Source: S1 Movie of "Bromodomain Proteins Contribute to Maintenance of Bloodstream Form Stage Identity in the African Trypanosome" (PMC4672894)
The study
The authors work with the bloodstream form of the parasite Trypanosoma brucei, the stage that lives in mammalian blood. They block bromodomain proteins, which bind acetylated histones, with the small molecule I-BET151 or by genetic depletion, and test effects on gene expression, surface proteins, antibody uptake and infection in mice.

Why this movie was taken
It is the vehicle control of a pair; the other movie shows cells treated with I-BET151. Here, live L224 cells (a Lister 427 bloodstream line with two marked VSG expression sites) were treated with DMSO only, for 2–3 days, and imaged in medium in a glass-bottom dish on a DeltaVision inverted microscope. Single panel, greyscale; no fluorescent marker is mentioned, and the image looks like transmitted light (the mode is not stated). There are 500 frames. The methods give 1 ms intervals, but no clock is printed, so the real frame timing is unsure. Scale bar 15 µm.

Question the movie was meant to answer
How do control cells behave in medium, as a baseline for comparison with drug-treated cells?

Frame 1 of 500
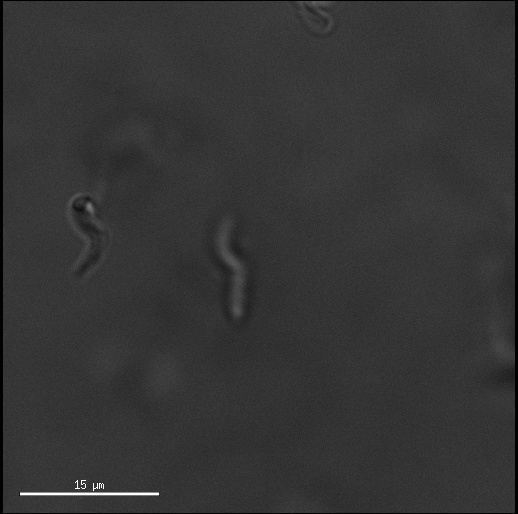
These are bloodstream-form trypanosomes, extracellular parasites that swim continuously in mammalian blood. From other work, each slender cell is shaped by a subpellicular corset of microtubules. A single flagellum emerges from the flagellar pocket near the posterior end and runs forward attached along the body. Dynein-driven waves, usually starting at the flagellar tip, bend the whole cell and pull it forward, tip first. The surface carries a dense coat of one variant surface glycoprotein (VSG), and swimming helps sweep VSG-bound antibody back to the pocket for endocytosis. Bromodomain proteins help maintain this bloodstream programme of gene expression. These cells received only DMSO, so they set the baseline for behaviour with those proteins uninhibited.

Here the parasites are long, thin and bent. The central cell holds a shallow S about 11 µm long, and its neighbour curls one end into a tight hook, as expected if flagellar bending is deforming flexible bodies. Others lie at the field edges or as out-of-focus blurs, so the cells occupy different depths and at least some are probably suspended in the medium. Neither flagellum nor nucleus is resolved, so I cannot assign anterior and posterior ends, and one frame cannot show whether the cells are beating or travelling.

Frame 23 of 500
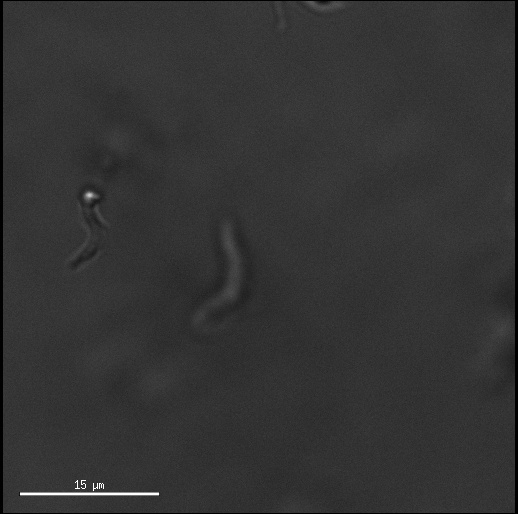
The parasites are actively bending in three dimensions, but the two in mid-field hardly travel, so these 22 frames probably catch part of a beat. The central cell keeps its upper end almost in place while its lower end first turns toward the viewer, seen as a bright spot. A thin extension then comes into view, and the end swings sideways into a hook as the S opens into one curve. Its neighbour does roughly the reverse: a slender projection at its upper end shortens into a bright spot, probably by tilting out of focus rather than retracting.

These thin, mobile ends are probably anterior, where the flagellum reaches the narrowing tip. Dynein-driven sliding of flagellar microtubules would bend the attached body, but I cannot yet tell which way the bend travels. The central cell now shows about 13 µm, so my earlier 11 µm was foreshortened. The cell at the upper edge moves too: its folded loop tilts out of view and a thin projection reaches into the field instead, so it is probably beating in place.

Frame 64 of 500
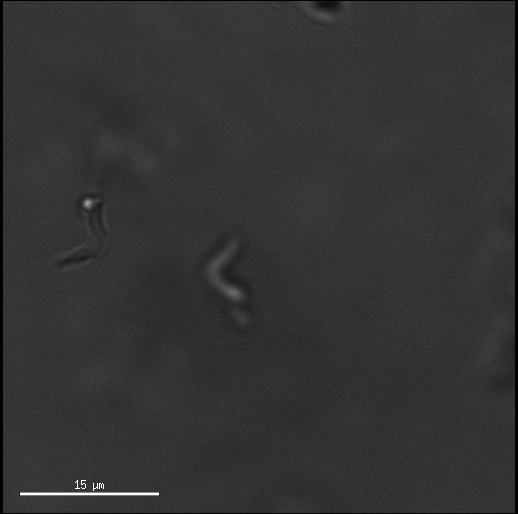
The central parasite sends a bend along its body from the thin lower end toward the blunter upper end. The bend forms near the lower end as that end whips across to the other side, then shifts from about 9 to 4 µm from the upper end, moving less as it goes. This settles the direction I could not read before. It supports a tip-to-base flagellar wave, which is the forward beat in other work, with the thin end anterior. The upper, probably posterior, end shifts roughly 2 µm toward the thin end, though folding or tilting could explain this without net swimming. The faint separate spot is probably the anterior end leaving focus, not a detached piece.

The neighbour's bright spot gives way to a slender projection, then returns, which favours repeated tilting over retraction. Its body stays nearly in place, perhaps touching the glass.

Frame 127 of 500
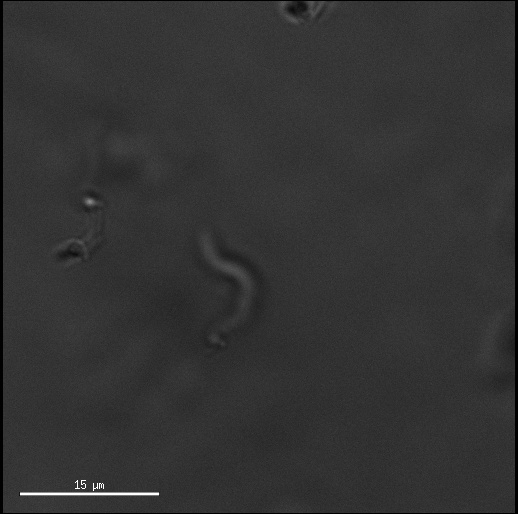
The central parasite starts and propagates another bend without clearly swimming anywhere. It first unfolds, its old bend flattening into a broad curve and its thin end extending. The thin end then hooks, curls into a loop and whips across. The resulting bend moves about 4–5 µm toward the blunt end between frames 117 and 127, and the cell is an S again. This second base-directed bend strengthens the case for a tip-to-base flagellar wave. Fully extended, the cell traces about 17 µm, so my earlier 13 µm was still foreshortened.

The blunt end's earlier 2 µm shift was probably folding, since it reversed on unfolding. That end now swings sideways about 4 µm, probably body recoil.

The neighbour's bright spot recurs at frames 64, 95 and 127, suggesting rhythmic beating roughly every 31 frames, though sparse sampling could mislead. At 1 ms per frame that would be about 32 Hz, faster than the roughly 20 Hz typical elsewhere, so the true interval may be longer. Its body stays put while its lower end folds, consistent with contact to glass.

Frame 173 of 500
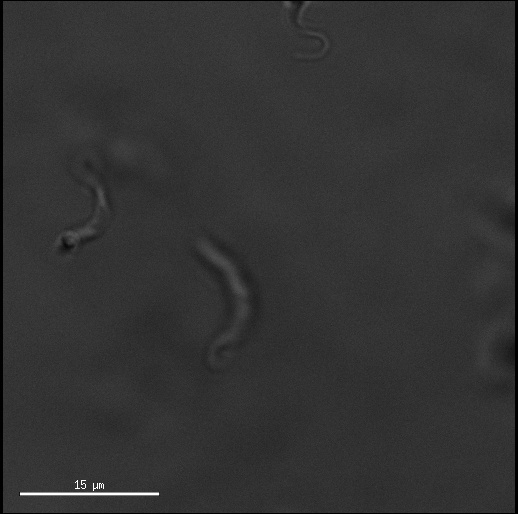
The cell at the upper edge swings its thin, probably anterior end into view and beats it from the tip. A single curve at frame 158 gains an outward hook at 165. By 173 the tip has whipped back about 4 µm, leaving an S with the newest, opposite bend nearest the tip. This independently supports tip-started waves. The filament is evenly slender, about 10 µm in view, so it is probably the narrow anterior end with its flagellum; body and flagellum are not separable here.

The central parasite repeats its cycle. The bend near its blunt end flattens by frame 150 while the anterior end foreshortens into bright spots, then that end extends and hooks again. Its blunt end shifts only about 1 µm, so it again beats without clear travel.

The neighbour's shapes at 135 and 142 roughly recur at 165 and 173, supporting the 31-frame rhythm, although the compact spot expected at 158 is a streak with a visible projection. Its folded lower end still stays put.

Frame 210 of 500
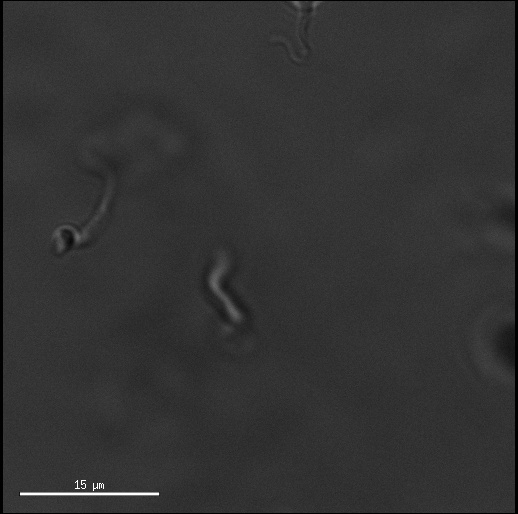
The parasites keep beating from the tip without clearly travelling. The upper-edge cell shows this best: its anterior end folds into a tight bend at frame 179, straightens through 185–191, reforms an S by 198, then hooks back by 204–210. As new bends appear distally, the older one relaxes toward the body.

The central cell's hooked tip crosses to the other side by frame 185, and its elbow moves from about 11 to 8 µm from the blunt end by 196, again tip to base. A second bend of the same sense opens at a bright spot nearer the blunt end, probably a bend first seen edge-on, and the two merge into a sharp bend about 4–5 µm from that end by 198–205. Bends of this sense stood there at 64 and 198, with an opposite bend at 127. A full cycle is therefore about 134 frames, or 7–8 Hz at 1 ms. That is slower than the 18 Hz of steady swimmers elsewhere (PMC3499580), while the neighbour's rhythm is faster, so the beats cannot fix the frame interval.

The neighbour's 31-frame rhythm also weakens: at 204 it is kinked, unlike 173, and it straightens abruptly by 210. Its stationary lower end now shows a ring, probably a fold viewed end-on.

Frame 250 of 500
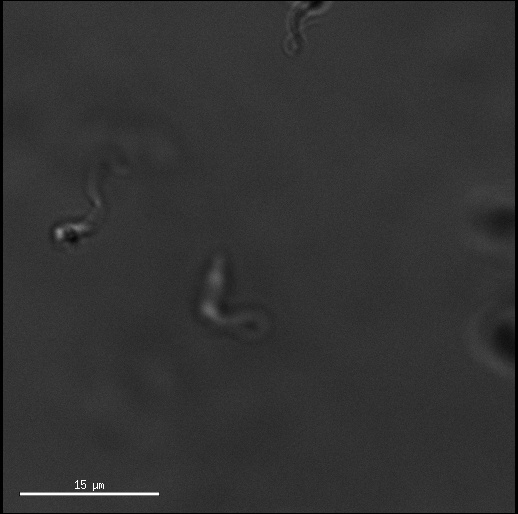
The central parasite begins another beat from its thin end. Its old bend flattens by frame 217, then a slender tip a few micrometres long extends and turns sideways. The sharp corner behind this tip, about 9 µm from the blunt end at frame 230, probably moves back to merge with a same-sense bend about 5–6 µm from that end by 243, while the tip curls into a loop. This fits tip-to-base bending, though tilting may exaggerate the shift. A bend of the same sense was present at 198, only about 45 frames earlier and with no clear opposite bend between them, so the roughly 134-frame cycle is irregular. The blunt end shifts about 2 µm tipward as the body folds, again without clear swimming.

The neighbour now shows wave direction too: a kink in its slender upper part moves roughly 3 µm toward the stationary folded end between 217 and 237. That slender part is therefore probably anterior, and the stuck end posterior.

The upper-edge cell straightens, then curls its tip into a loop that persists from 237 to 250, possibly a crossing of a three-dimensional coil.

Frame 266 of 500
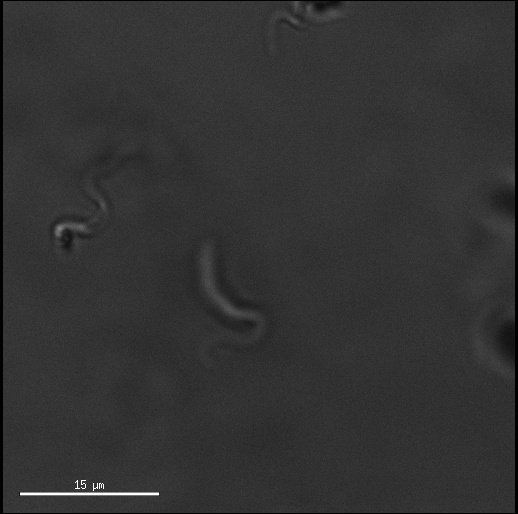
The central parasite releases its old bend while its flagellum sets up new ones toward the tip, which dynein switching between opposing flagellar microtubules could explain. The sharp corner near its blunt end softens into a broad curve, and from about frame 255 the thin anterior end appears beneath the hairpin, then hooks the opposite way. By 266 three alternating bends share one body. The hairpin stays about 12 µm from the blunt end, so I see no bend travel here. The loop I called the tip at 250 was probably this hairpin, with the real tip out of focus. The traced length is now about 20 µm, so 17 µm was also foreshortened. The blunt end moves back nearly 2 µm, reversing its earlier shift: folding recoil, not swimming.

The upper-edge cell's loop opens from 258 as its tip swings outward; the remaining kink moves roughly 2 µm toward the body, favouring a folded-back tip over a coil and again fitting tip-to-base waves.

The neighbour's anterior sweeps sideways while its folded end stays put.

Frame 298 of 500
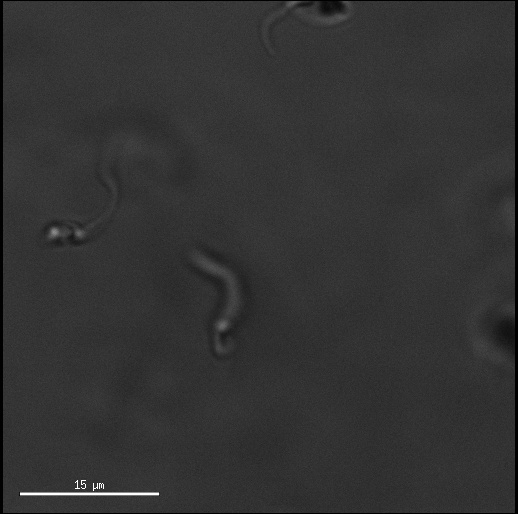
The central parasite now moves the bend that stayed put in my last note. The hairpin about 12 µm from the blunt end at frame 271 gives way to a same-sense corner about 6 µm from it by 282, with both present at 277. This fits a flagellar wave moving from tip to base. The anterior end then swings toward or away from the viewer, leaving a bright spot, and hooks again by 298. The blunt end shifts about 2 µm, mostly sideways, so the beating still gives no clear travel.

The upper-edge cell completes what looks like one beat: a single curve at 271–277, new tip bends at 282–293, then a single curve again. That is about 20–27 frames, so its rhythm seems faster than the central cell's.

The neighbour's fold, long stationary, rearranges into two bright spots by 293, perhaps by rolling. Its main anterior bend broadens and shifts about 2 µm away from the fold; this could be unfolding or a brief reverse wave.

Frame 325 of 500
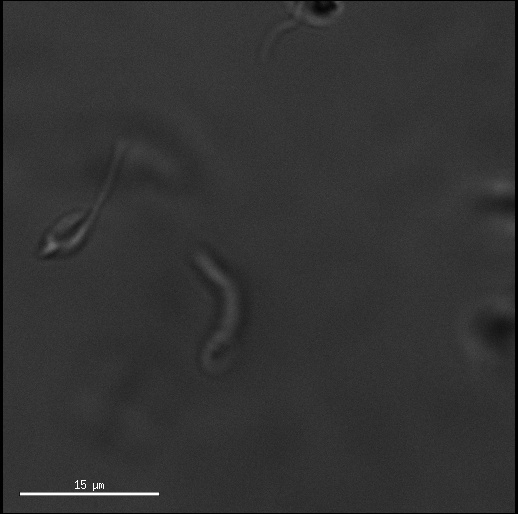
The neighbour now unfolds the end I had called stuck. Its two bright spots open into a narrow loop that lengthens from about 4 to 7 µm and swings into line with the slender part, which loses its S and straightens by frame 325. The loop's far tip shifts about 2 µm, so it is not firmly fixed; stored bending in the microtubule corset and flagellar force could both open the fold. A blurred streak beside its slender end may be more of this cell out of focus, making my anterior assignment less secure.

The upper-edge cell again hooks its tip by 307–316 and returns to a single curve by 325. This supports its 20–27-frame beat, which at 1 ms would be about 37–50 Hz. The central cell's cycle would be only 7–8 Hz at that interval, so the two cells pull the estimate opposite ways and leave the true interval open.

The central parasite flattens its bend by 311–316 as a thin anterior tip comes into focus, then curls that tip into a loop. Its blunt end moves less than 1 µm, again showing no clear travel.

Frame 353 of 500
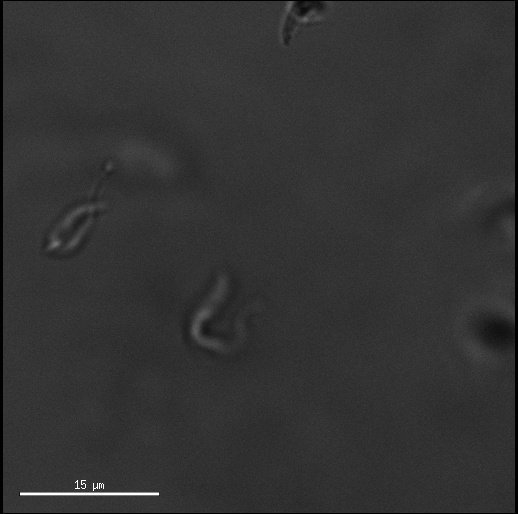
The central parasite carries one bend along much of its body, the clearest tip-to-base wave so far. From about frame 331 the loop near its anterior end opens into a U as the thin tip swings across. The turn moves continuously from about 11 µm from the blunt end at 335, through 9–10 µm at 344, to 6–7 µm at 353, sharpening as it goes, while the older opposite bend flattens ahead of it. That is about 0.2–0.3 µm per frame, or roughly 200–300 µm/s at 1 ms, plausible for a flagellar wave. The blunt end swings over 3 µm toward the loop. Recoil from the folding body probably contributes, but this end now lies several micrometres tipward of its position at the start, so some slow swimming is possible.

The neighbour's loop proves to be a hairpin: one arm separates by 344 and ends freely across the slender part. The fold is therefore mid-body, and this thicker free end, not the fold as I thought, is probably posterior. The slender part shortens while the blurred streak stays, so the streak is probably another cell.

The upper-edge cell folds its tip into a narrow V without returning to a single curve by 353, which weakens its 20–27-frame rhythm.

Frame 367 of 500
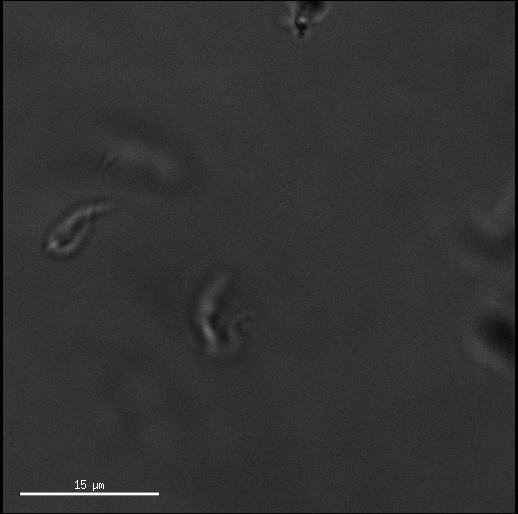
The central parasite finishes one bend while the next form behind it, so several phases of the flagellar wave share its body. The sharp corner about 6 µm from the blunt end opens into a shallow arc slightly closer to that end, the turn beyond it tightens, and an opposite bend sharpens near the thin tip. This fits tip-to-base waves that flatten in the thicker posterior, where the microtubule corset probably resists bending. The blunt end moves less than 1 µm.

A defocused parasite at the field's edge, beyond the central cell, sweeps its curved body about 4 µm. Near 1 ms per frame that is far too fast for swimming, so it is probably a beat stroke.

The neighbour's slender part fades by 365–367, probably tilting out of focus, while its hairpin persists. A faint thread now meets the blurred streak, so calling that streak another cell is less secure. The upper-edge cell's tip shortens to a spot, probably folding or tilting; still without a single curve, it further weakens the 20–27-frame rhythm.

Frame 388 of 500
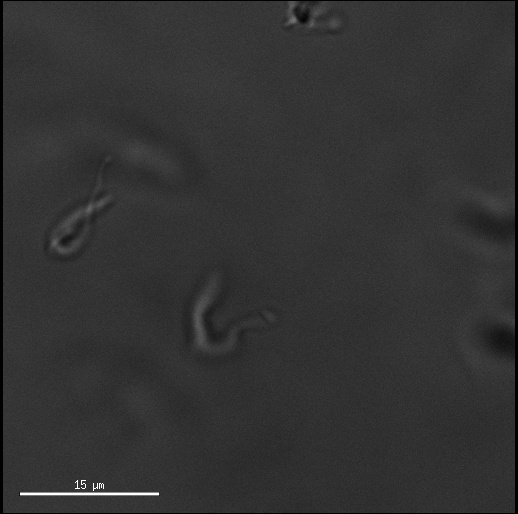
The central parasite now releases a hairpin while its flagellum starts another bend at the tip. The opposite bend near the tip straightens by frame 377, so the thin anterior arm lies alongside the thicker body. From 381 this arm swings away, and the hairpin opens into a broad U with its turn about 8–9 µm from the blunt end. That is only slightly closer than at 367, so this phase shows mostly unfolding. By 385–388 the tip hooks again, which fits beating that starts at the tip. The blunt end moves about 1 µm, without clear travel.

The neighbour's slender anterior tilts back into focus, first as a spot, then by 385–388 as a continuous filament. It crosses the posterior end and stops beside the blurred streak, so the thread belongs to this cell and the streak is again probably another cell. The neighbour traces about 21 µm, close to the central cell's 20 µm.

The upper-edge cell unfolds a process sideways. The defocused parasite beyond the central cell flattens its curve, probably finishing a beat stroke.

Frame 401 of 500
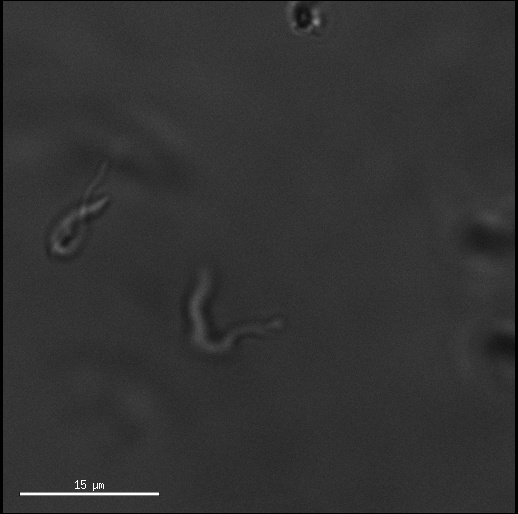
The central parasite unfolds gradually in this interval rather than carrying a bend quickly toward its blunt end. Its broad U opens into an L as the thin anterior arm extends about 1 µm and its hooked tip straightens into a shallow wave. The turn stays about 9 µm from the blunt end, although at the earlier 0.2 µm per frame it should have travelled over 2 µm. The wave therefore probably alternates between build-up or release and fast travel, though out-of-plane bending could hide some movement. The blunt end swings a little over 1 µm sideways, probably recoil as the body opens.

The neighbour nearly holds its crossed loop, its slender anterior still in focus, while the streak beside it fades and breaks into fainter bands. That independent change strengthens the view that the streak is another cell moving in depth.

The upper-edge cell's sideways process shortens to a spot again, probably folding or tilting. The defocused parasite material beyond the central cell shifts up to 1.5 µm, a slower movement than its earlier sweep.

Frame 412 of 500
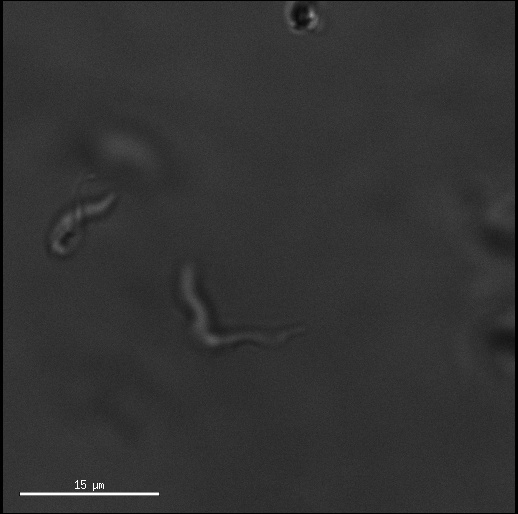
The central parasite keeps unbending as its anterior tip goes through a quick local stroke, so most of the flagellum is probably in a release phase. Its broad turn opens further and narrows to a corner as the anterior arm straightens, but the corner stays about 9 µm from the blunt end, so again no bend visibly travels. The tip looks forked at frames 407–408, probably folded back on itself, and then extends as a thin filament by 412, reaching about 2 µm farther out. The blunt end swings nearly 2 µm sideways, probably recoil from this opening. The traced length is about 19 µm, so most of the cell lies in the focal plane.

The neighbour's slender anterior fades from frame 405 and curls into a faint arc by 410–412, so it probably bends while tilting out of focus. Its hairpin persists but starts to rearrange: the thick posterior now projects about 4.5 µm beyond the crossing, against just over 3 µm at 401. The streak beyond it gathers into one broad patch, again changing separately, as expected of another cell. The upper-edge cell stays a compact spot, so its rhythm cannot be read here.

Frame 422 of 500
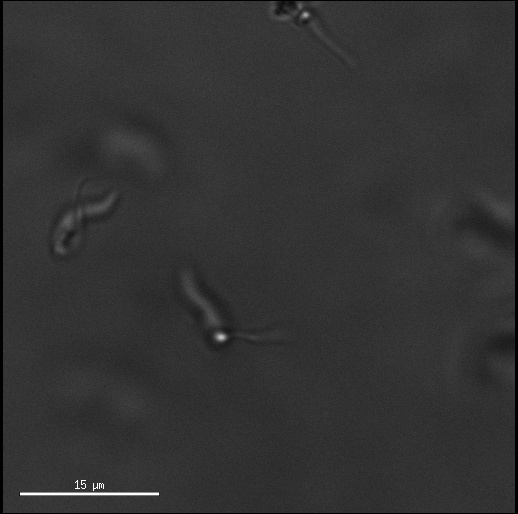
The central parasite now bends out of the focal plane at its corner, so its beat continues in three dimensions rather than as a flat wave. A bright spot builds steadily there from frame 417 while the anterior arm beyond it dims and appears about 2 µm shorter. The body is probably turning end-on, as in earlier bright spots. The corner ends about 8 µm from the blunt end, previously 9 µm, but this small shift could be foreshortening and is not clear bend travel. The blunt end moves under 1 µm.

The upper-edge cell throws out a straight, slender process, probably its anterior. It appears around 417, shows over 5 µm by 419 and about 7.5 µm by 422, as the compact part shifts roughly 2 µm the other way, probably recoil or rolling. This speed rules out growth and supports my view that the spot was a folded or tilted filament. Its release came far later than a 20–27-frame beat predicts.

The neighbour nearly holds its crossed loop.

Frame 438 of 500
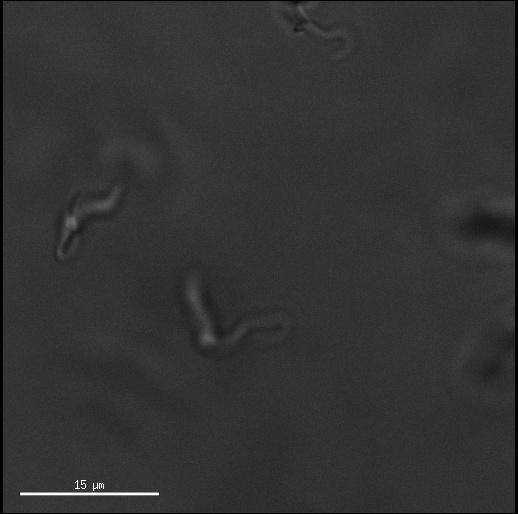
The central and upper-edge parasites both start new strokes at their anterior tips, again consistent with flagellar waves that begin distally. In the central cell, the nearly straight anterior arm lifts and curves from frame 430, and by 438 its tip is hooked, with a bend opposite in sense to the older corner. The corner's bright spot dims as the arm comes back into view, supporting my reading of it as a body turned end-on. The corner swings about 1.5 µm sideways and now lies roughly 7 µm from the blunt end. That is too small a shift, with tilting involved, to count as clear wave travel.

The upper-edge cell's straight process curves by 425, and its tip then reverses into a hook by 435–438, leaving an S. Such rapid bending strengthens its identification as a flagellated anterior end.

The neighbour's hairpin turn now seems to slide toward its thin end: it lies about 10 µm from the thick posterior tip, against about 8 µm at 401, as the thin arm beyond the crossing shortens. That is opposite in direction to the central cell's waves, so it may be a base-to-tip bend, passive unfolding, or partly tilting. The crossing point brightens, probably where the body rolls, while the posterior end moves under 1 µm.

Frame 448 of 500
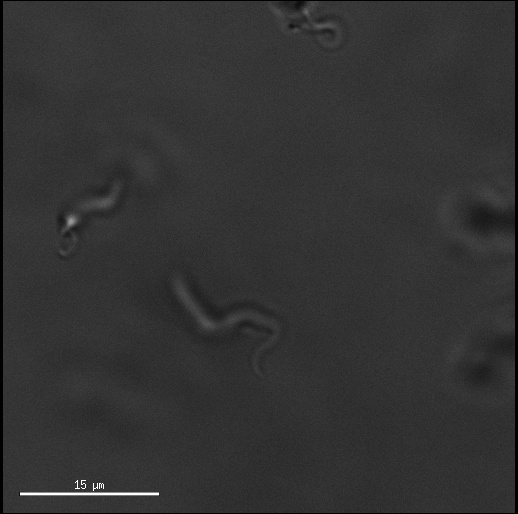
The central parasite now carries several phases of its flagellar wave at once, with the newest bend nearest the tip. A faint filament appears beneath the turn from about frame 441 and comes into focus, showing about 5 µm of thin anterior end by 448, its end curling opposite to the turn. The hook I called the tip at 438 was therefore this turn, with the real tip out of focus. The old corner opens from roughly 75° to 105° but stays 6–7 µm from the blunt end, so it relaxes rather than visibly travelling. The blunt end swings nearly 2 µm sideways, probably recoil. The cell traces about 20 µm, matching its earlier maximum.

The upper-edge cell curls its hook into a tighter loop, whose turn lies about 1 µm nearer the body; this fits tip-to-base bending, though curling alone could do it.

The neighbour's hairpin rounds into a small ring by 448, now formed by its slender part, as the turn reaches about 11 µm from the posterior tip. This continues the shift toward the anterior end. The crossing spot brightens, probably by twisting or rolling, while the posterior end stays put.

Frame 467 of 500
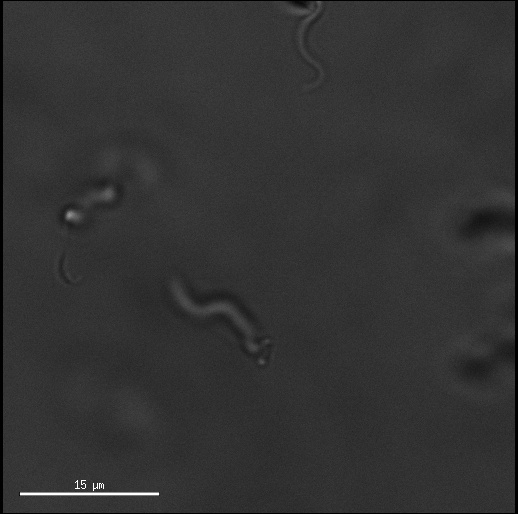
The central parasite now moves a train of bends along its body, supporting tip-to-base flagellar waves. The old corner, nearly stationary in my last notes, shifts from about 7 to 5 µm from the blunt end and becomes shallower. The opposite bend behind it follows from about 11 to 7 µm, near the earlier 0.2 µm per frame. Its tip hooks sideways by frame 451, then folds into small bright spots by 467, probably turning toward or away from the viewer. The blunt end moves under 1 µm in these frames.

The upper-edge cell uncurls its loop from 454 and extends about 10 µm of slender anterior end. The old turn moves roughly 4 µm toward the body while new alternating bends appear beyond it, so the loop's earlier shift probably was wave travel.

The neighbour's ring lengthens, then opens into a J by 464–467. Its turn has reached nearly 13 µm from the posterior tip and leaves only a short arm beyond it, so the fold is probably running off the thin anterior end. From 401 to 464 it shifted nearly 5 µm in that direction, opposite to the other cells' waves. In other work base-to-tip beats let the flagellum fold back on itself and turn the cell (PMC3499580), but passive unfolding could look similar. Its posterior projection shortens to a spot, probably by tilting.

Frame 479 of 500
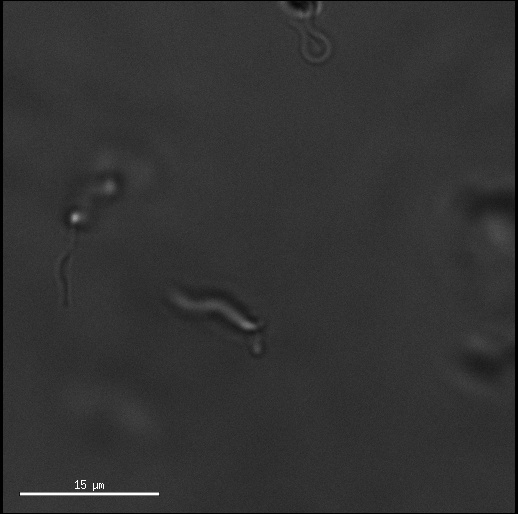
The central parasite's bend train reaches its posterior and flattens there, as a tip-to-base flagellar wave would against a stiffer, thicker body. The two shallow bends move from about 4.5 and 7 µm to 3 and 5 µm from the blunt end. Behind them, a sharp corner replaces the cluster of spots about 10 µm from that end, with a short process turned sideways, so much of the anterior is probably still tilted out of focus. The blunt end shifts just over 1 µm, again without clear swimming.

The upper-edge cell curls its tip back from frame 469, closes a loop by 473, then carries the tip past its own shaft toward the body. The turn draws about 3 µm bodyward, partly by folding.

The neighbour's J uncurls by 471 and extends nearly 3 µm as a slender, wavy filament joined to the bright spot. This favours an anterior arm that swung free, though part of the loop could still be out of focus.

